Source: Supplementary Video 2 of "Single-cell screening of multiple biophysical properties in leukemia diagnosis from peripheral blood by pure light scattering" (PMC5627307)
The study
The authors send single, unlabelled human blood cells one after another through a microfluidic channel, lined up by a viscoelastic fluid, and record the laser light each cell scatters. Matching the scattering profile to simulations gives estimates of cell size, nucleus-to-cytosol ratio and refractive index.

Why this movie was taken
It shows the raw camera recording for a sample of peripheral blood mononuclear cells (T-lymphocytes, B-lymphocytes and monocytes), apparently from a healthy donor and not sorted by class. It is a scattering pattern on the sensor, not an image of the cells: position corresponds to scattering angle (system range about 3–30°), and brighter pixels mean more scattered light (632.8 nm laser). The colour is not a fluorescent marker. The central area is dark because a beam stopper removes the incident light. Single panel; the recording covers 120 s; cells flow at about 100 µm/s. No scale bar is stated.

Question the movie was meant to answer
What scattering patterns do individual mononuclear cells produce as they pass the beam, and how do they vary from cell to cell?

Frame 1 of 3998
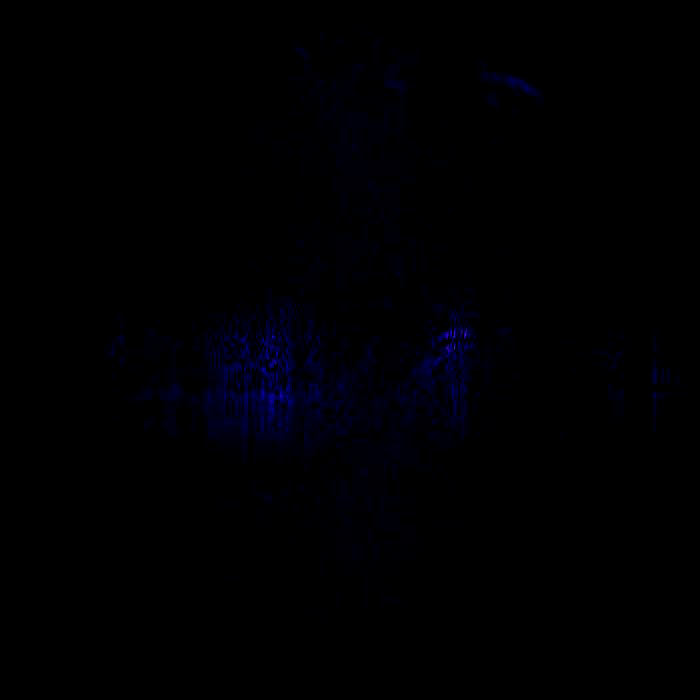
Peripheral blood mononuclear cells (T and B lymphocytes and monocytes, unlabelled and apparently from a healthy donor) are being carried in single file through a laser beam by a viscoelastic fluid, whose elastic forces push them to the channel's centreline. Each cell bends light because its cytosol and denser, chromatin-filled nucleus have higher refractive indices than the medium. In general, a resting lymphocyte is a small sphere, roughly 6–9 µm across and nearly filled by its nucleus, whereas a monocyte is larger, with more cytoplasm and an indented nucleus. Those differences should alter the scattered light: cell diameter mainly sets the spacing of interference rings, while nuclear proportion and refractive index shape their relative heights and overall strength. The recording therefore probes each cell's architecture, with distance from the beam axis standing for scattering angle.

At this moment the beam is probably empty, between cells. No concentric rings surround the blocked centre; only faint, irregular speckle and vertical striping remain, mostly on either side of it, with a weak isolated arc farther out. This is most likely stray light from the channel walls and optics, the baseline against which a passing cell must stand out, although a very weak scatterer cannot be excluded.

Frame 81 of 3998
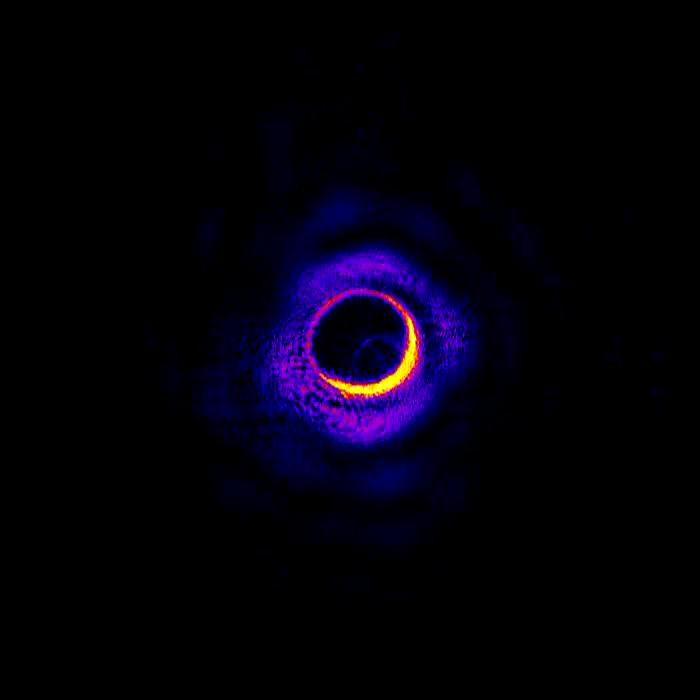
A mononuclear cell has now been carried into the laser, giving the first clear single-cell scattering pattern. The faint speckle persisted without rings until a weak halo appeared about 2 s into the recording; within roughly 0.4 s the halo became strong. At 100 µm/s that is about 40 µm of travel, so the rise most likely reflects a cell moving into the beam's brighter core, not a change in the cell itself.

The cell sends most of its light forward, as expected for a body many wavelengths wide with an index only slightly above the medium. Around the stop lies a strong lobe, then a dark gap and a much weaker outer band: interference between waves crossing the cell and its surroundings. The roughly circular symmetry fits a near-spherical cell. The one-sided bright rim probably reflects an off-centre stop or beam, though an eccentric nucleus could contribute. Lymphocyte or monocyte cannot be decided without fitting the angular profile.

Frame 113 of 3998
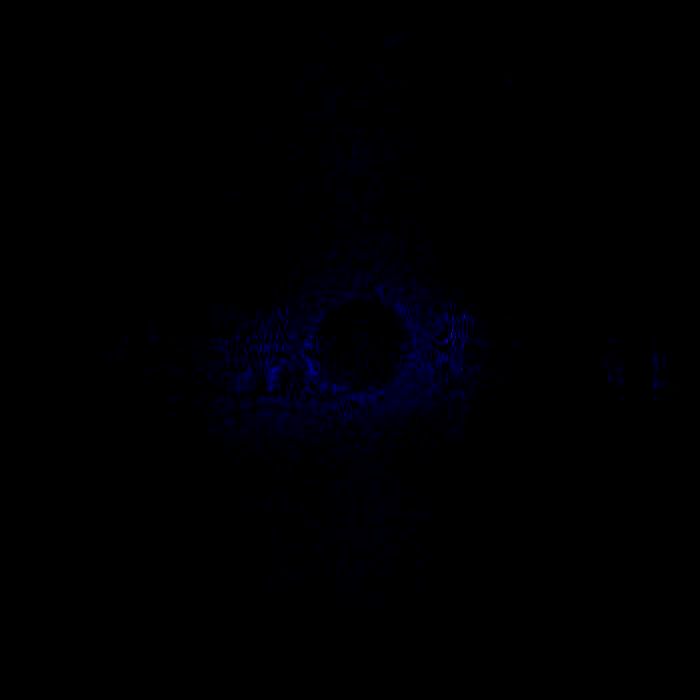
The first mononuclear cell has crossed the beam and left. It scattered slightly more strongly about 0.15 s after the previous frame, when faint outer bands became easier to see. It then dropped to a dim rim within roughly 0.2 s, about 20 µm of travel, and was gone by 2.9 s. The central lobe and first dark gap stayed at nearly the same angles while brightness changed, so the cell probably kept its size and shape, with only its illumination changing. The outer bands probably emerged because weak wide-angle light became detectable. The brighter side of the rim kept its orientation, which favours an off-centre stop or beam, though a non-rotating cell with an eccentric nucleus could look similar.

The channel then returned to the stray-light baseline. Now a weak glow surrounds the stop again, without clear rings. This may be another cell entering the beam's edge or a weak scatterer such as a platelet, but background fluctuation remains possible.

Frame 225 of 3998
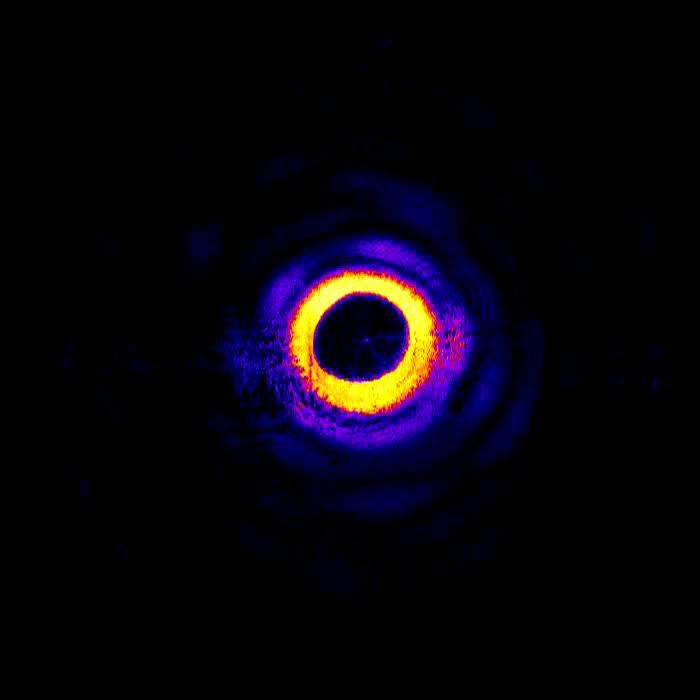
A strongly scattering, probably mononuclear cell is now in the beam, about 6.7 s into the recording, after rising from baseline at 6.3 s, within roughly 40 µm of travel. Its forward lobe is probably near the camera's limit, and several closely spaced dark gaps follow at wider angles. Scaled against the authors' recording of beads of known size, the gaps fit a nearly uniform sphere about 8 µm across. That is close to the reported mean of 7.5 µm for mature lymphocytes [PMC10521707], but a nucleus shifts such gaps, so size is approximate and class undecided.

The earlier glow did build: by 3.6 s it was a smooth lobe that fell off without rings, and it was gone by 4.0 s. It could come from a damaged cell, a small particle or a cell off the centreline. At 4.4–4.8 s a different scatterer sent light into three bright sectors with broken outer arcs. The sectors held their orientation for about 40 µm of travel, so this was probably a markedly irregular cell, or a small cluster, that did not tumble.

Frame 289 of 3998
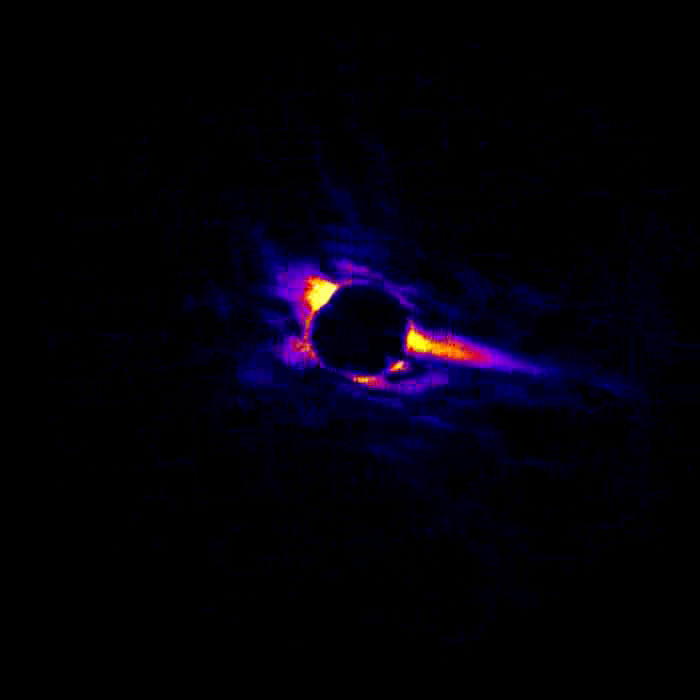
The beam has just been crossed by something that does not scatter like a single rounded blood cell. At about 8.2–8.4 s, light broke into many bright grains across wide angles, crossed by a one-directional streak, instead of rings. Such speckle arises when many irregularly placed parts interfere, so this was probably a cell clump, a damaged cell with debris, or a fibre; a bubble is possible. The streak suggests an elongated body or straight edge lying across its direction. It showed faintly near 8.0 s and persists now at a similar orientation, so the object is probably leaving without much tumbling. A sphere-based fit would not suit it.

Before that, a separate cell probably followed the 6.7 s cell closely. The whole pattern drifts steadily one way while a scatterer crosses the beam, and between 6.9 and 7.1 s it jumped back to where entering cells begin, with a changed outer band. This new cell peaked at about 7.4 s, brighter than its predecessor, and was nearly gone by 7.8 s. Fine parallel fringes of constant spacing crossed it, which suggests a weaker companion travelling about 40 µm away along the flow.

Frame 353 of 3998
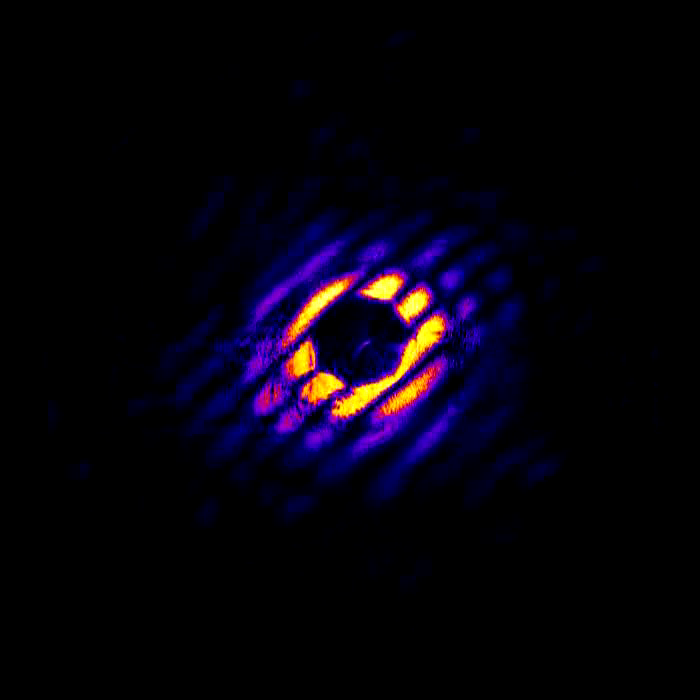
Two cells are probably crossing the beam together at about 10.6 s. Their scattered waves overlap and interfere, cutting the ring pattern into nearly parallel fringes. The dark fringes are almost black, so the pair probably scatter with similar strength. Weak fringes appeared about 0.3 s earlier, and through the brighter part of the passage their tilt and spacing hardly change, so the two travel together without turning. Scaled against beads of known size, the fringe spacing puts the centres about 8–10 µm apart, so cells of 7–8 µm would be touching or nearly so. Their common axis lies oblique to the apparent flow direction. Loose adhesion, or cells brought into contact by the flow, could explain them; an irregular single particle is less likely. This signal needs a two-cell model or exclusion from single-cell analysis.

The irregular object had left by 9.0 s. A single rounded cell then crossed at about 9.5 s, with a broad forward lobe and faint outer rings, and was essentially gone 0.4 s later.

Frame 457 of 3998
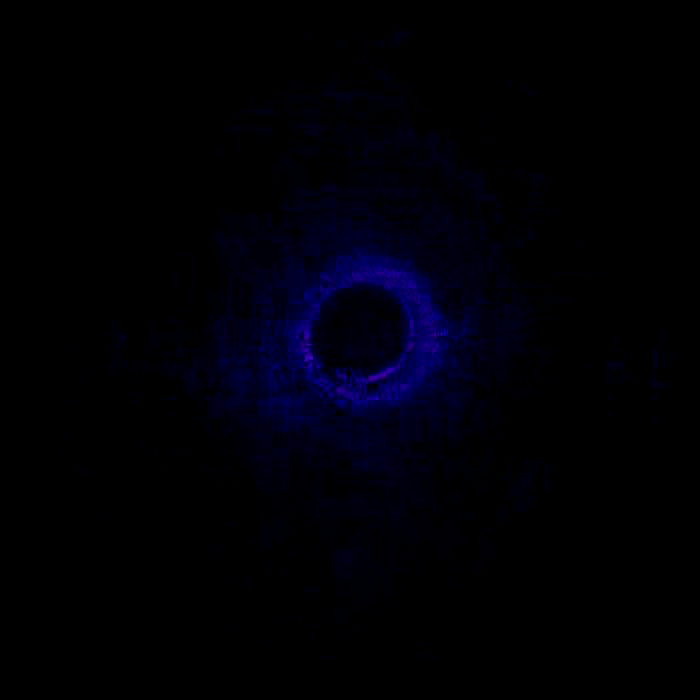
Two cells, probably mononuclear, have crossed the beam about 0.8 s apart, each apparently with a companion nearby. After the touching pair left by 11.1 s, the channel stayed near baseline for about a second. At 12.4–12.8 s the first cell gave a strong forward lobe and patchy outer bands crossed by fine parallel fringes. Their spacing puts the companion about 33 µm away, some three to four times the earlier pair's separation. It probably lay along the flow, since the fringes run perpendicular to the direction in which patterns drift during a crossing.

By 13.0 s the light had fallen almost to baseline, so the next signal is a new arrival, not the same partners drawing closer. This second cell rose by 13.2 s and peaked strongly near 13.5 s, with several rings and broader fringes that indicate a companion about 21 µm away. Within each passage the fringe spacing held steady, so each pair kept its separation. The shallow fringes suggest one member scattered much more strongly, though saturation may hide contrast. At 13.7 s the dim rim that remains is probably this cell leaving.

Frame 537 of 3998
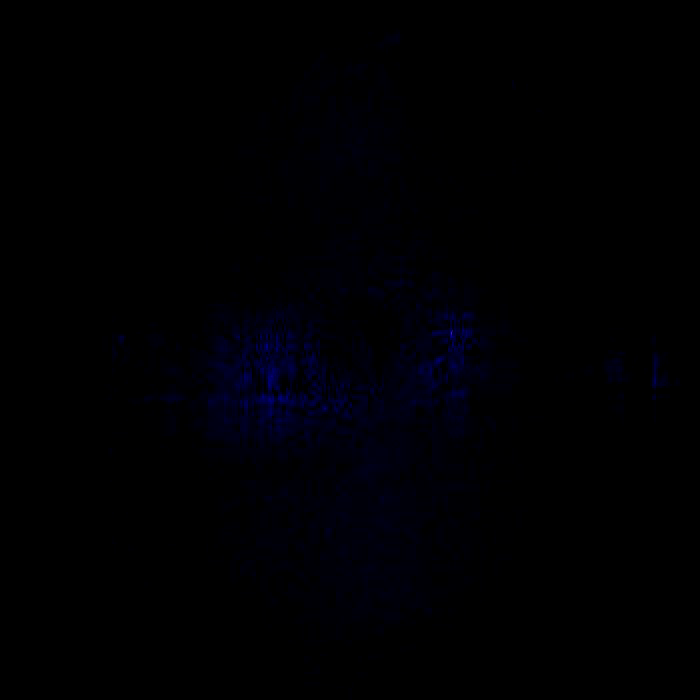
A weaker scatterer of uncertain identity crossed the beam at about 13.9–14.1 s, and the channel has since been essentially empty. It gave a smooth lobe that faded outward with no dark gap, rings or parallel fringes, several times dimmer than the preceding cell, and was gone by 14.5 s.

This was a separate body. The dim halo at 13.7 s came as the strong cell of 13.5 s faded, still with faint outer light, before the smooth lobe rose. It resembles the ringless scatterer at 3.6 s. A sharply bounded sphere should give rings, so this may be a cell that has lost its outline or contents, a cluster of small particles such as platelets, or a cell off the centreline. It cannot be assigned to a mononuclear class.

From 14.5 to 16.1 s no ring pattern appears, a gap of roughly 160 µm. The remaining speckle keeps its position while flickering, supporting stray light from channel and optics rather than moving cells. Spacing along the flow is therefore irregular: focusing centres cells without spacing them evenly.

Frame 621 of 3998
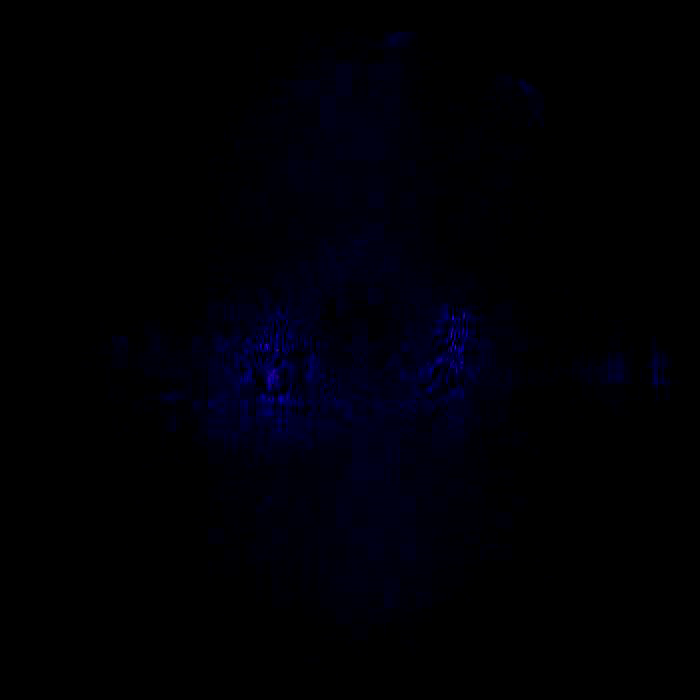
Two well-separated single cells, probably mononuclear, have crossed the beam, and the channel has returned to baseline. The first scattered strongly at about 17.0 s and had nearly gone by 17.4 s; the second peaked near 18.2 s and was gone by 18.6 s. That separation is roughly 125 µm along the flow, and neither pattern carries the parallel fringes of a pair, so each should suit single-cell fitting.

The second cell scattered much more light, probably saturating its forward lobe, yet its rings lie at similar or slightly wider angles. It is therefore probably not larger. A higher refractive index, or a path nearer the beam's core, would explain the brightness. Its first side band is patchy and slightly angular, perhaps reflecting an uneven nucleus or a departure from a sphere. The weak, ringless halo at 17.8 s may have been this cell at the beam's edge, or a separate weak scatterer. Neither cell's class can be assigned by eye.

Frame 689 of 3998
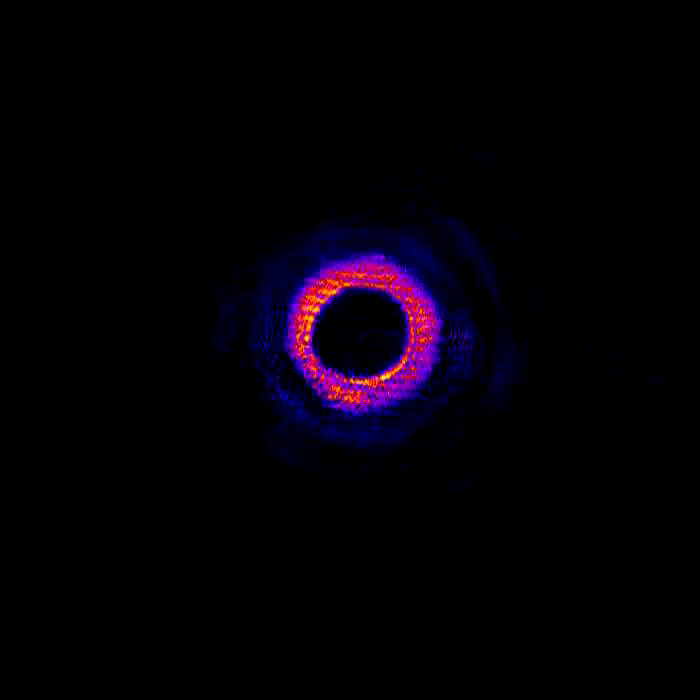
A strongly scattering cell, probably mononuclear, is now passing through the beam. The channel was near baseline at 20.0 s, so the cell reached its brightest recorded point at 20.3 s within about 35 µm of travel. Its forward lobe was probably saturated, and several patchy rings appeared at wider angles. By 20.7 s the light had weakened and the outer rings faded, but the lobe kept nearly the same angular width. This again fits an unchanged cell leaving the brighter core, though a close follower of similar size is possible.

Fine, shallow parallel stripes now cross the lobe. A weaker scatterer several cell diameters away may be interfering with this cell, or channel reflections may be responsible; single-cell fitting may be safer on the earlier, brighter pattern.

Before this, a weak, grainy halo without rings appeared at 19.0 s and was gone by 19.3 s. It was probably a platelet, debris or an off-centre cell, making a separate weak scatterer more plausible for the 17.8 s halo too.

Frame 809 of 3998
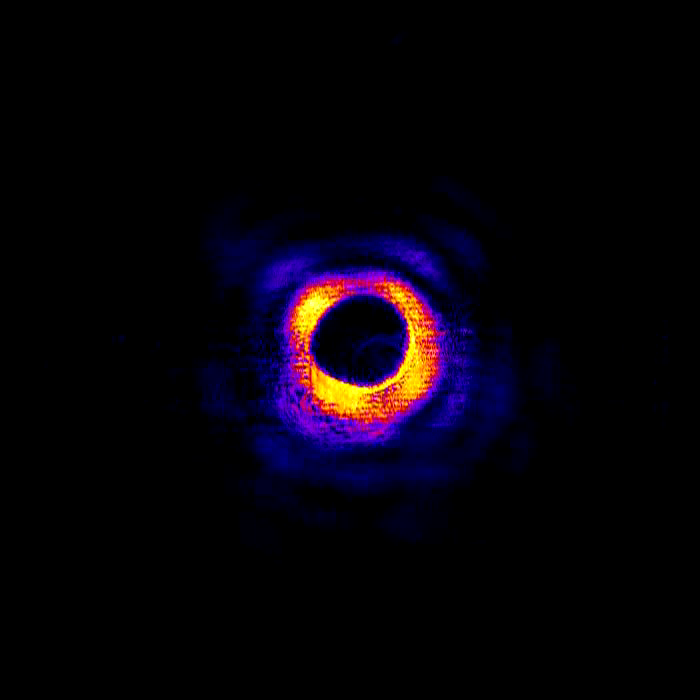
A strongly scattering, probably mononuclear cell has entered the beam at about 24.3 s, and its light departs clearly from the circular pattern of a uniform sphere. The forward lobe is angular and uneven, and the first side band breaks into separate patches. Its dark gaps lie at nearly the same angles as those of the 20.4 s cell, so the two are probably similar in size. An indented or off-centre nucleus, or a slightly deformed cell, could redirect light this way. An indented nucleus would suit a monocyte, but two touching cells remain possible. A concentric-sphere fit would give only approximate values for such a cell.

The 20.4 s cell had gone by 20.8 s. Another strong cell then crossed at about 21.4–21.6 s, roughly 100 µm behind it. Its rounded lobe and rings were cut by clear parallel fringes of steady spacing, so it probably had a weaker companion about 22 µm away along the flow. The faint striped glow at 21.9 s was this cell leaving. No ring pattern appeared between 22.1 and 23.7 s, at least 160 µm of flow. A diffuse brightening at 22.9 s spread into the stop's shade too, so it was probably background.

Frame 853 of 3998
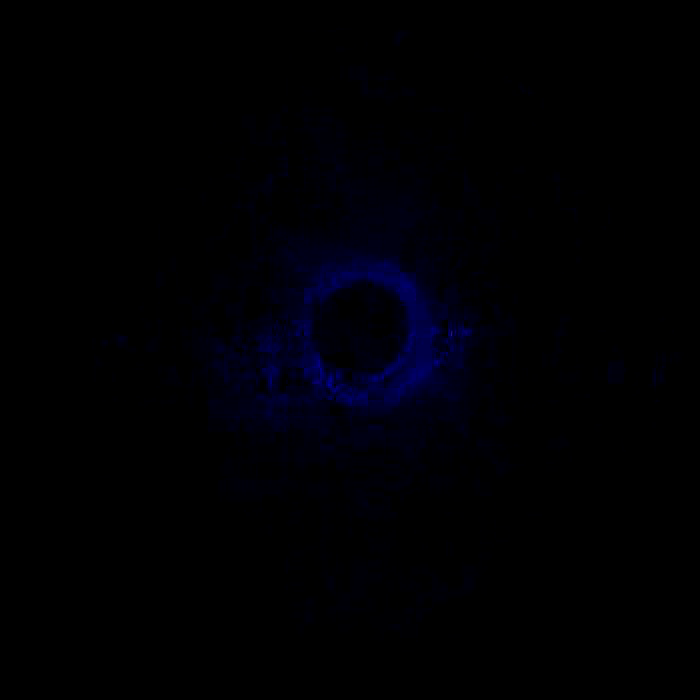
Two cells, probably mononuclear and of similar size but different symmetry, have crossed the beam about 100 µm apart. The first was brightest near 24.4 s, where its lobe and side patches still had their squared outline. By 24.6 s the same crossing showed a much rounder lobe and more continuous rings. The cell may therefore have turned, presenting an indented nucleus or deformed body from another side, or a neighbour's light may have mixed in. It had nearly gone by 24.8 s.

Fine parallel fringes crossed its pattern at both 24.4 and 24.6 s with unchanged spacing, which corresponds to about 46 µm along the flow. Their spacing differs from that of the earlier fringed cells, so fixed channel reflections are an unlikely source; a weaker companion travelling with the cell fits better. Whether the next cell was that companion is unclear, because the beam fell to baseline before it arrived.

The second cell appeared by 25.2 s and was brightest at 25.4 s, with a rounder lobe and more continuous rings, which fits a more nearly spherical cell better suited to single-cell fitting. Only a dim halo remains now, probably as this cell leaves.

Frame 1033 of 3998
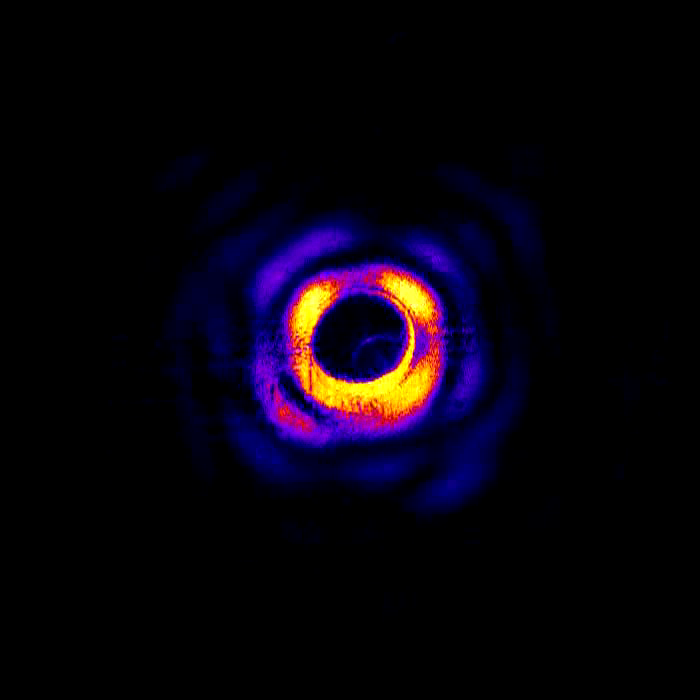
A strongly scattering cell, probably mononuclear, is in the beam at about 31.0 s, and it departs clearly from a concentric sphere. Its forward lobe is squared and split into uneven bright patches, and its outer rings break into arcs, with one side band much stronger than the rest. This resembles the 24.3 s cell, so such asymmetry recurs in the sample. An indented or eccentric nucleus, or a deformed body, would explain it and could suit a monocyte, but two touching cells remain possible.

About 1.8 s earlier, a different scatterer gave a strong, smooth lobe that faded outward without a clear dark gap or rings, brighter than the 14.1 s one but similar in form. The missing rings do not establish its class.

The preceding cell had left by 25.8 s. From about 27.5 to 28.8 s a weak one-sided glow with fine curved fringes stayed beside the stop. It lasted over a second, whereas centred cells take well under one, so it was probably a particle far from the centreline, where flow is slower. The beam was near baseline again at 29.6–30.5 s, before the present cell.

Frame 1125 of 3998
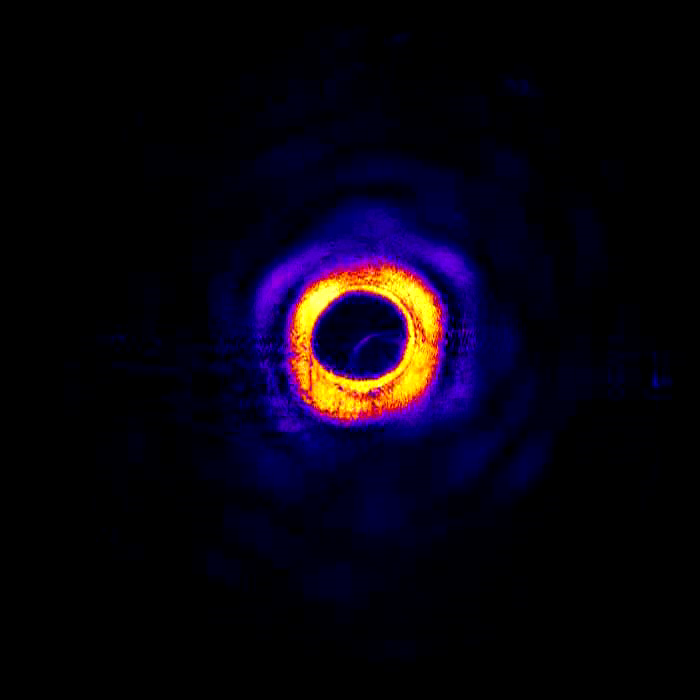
A new, strongly scattering cell, probably mononuclear, is in the beam at about 33.7 s. Its forward lobe has nearly the same angular width as the preceding cell's, so the two are probably similar in overall size, but here the lobe forms a more continuous ring instead of splitting into bright patches. This suggests a rounder body or more evenly distributed contents. Its first side band is still much stronger on one side, where the dark gap is partly filled, and the outer light is patchy. An off-centre nucleus or granules could cause this, as could uneven illumination. A concentric-sphere fit should suit this cell better than the last, though not perfectly, and its class remains open.

The preceding cell still showed its four bright patches, in the same orientation, as it dimmed at 31.1 s, so it crossed about 20 µm without visible tumbling. It was gone by 31.3 s, and the beam was empty through 32.8 s. A ringless halo then rose to a maximum near 33.2 s and had largely faded by 33.4 s, before the present cell appeared at 33.6 s. The halo was therefore a separate weak scatterer, perhaps a platelet cluster, debris or an off-centre cell.

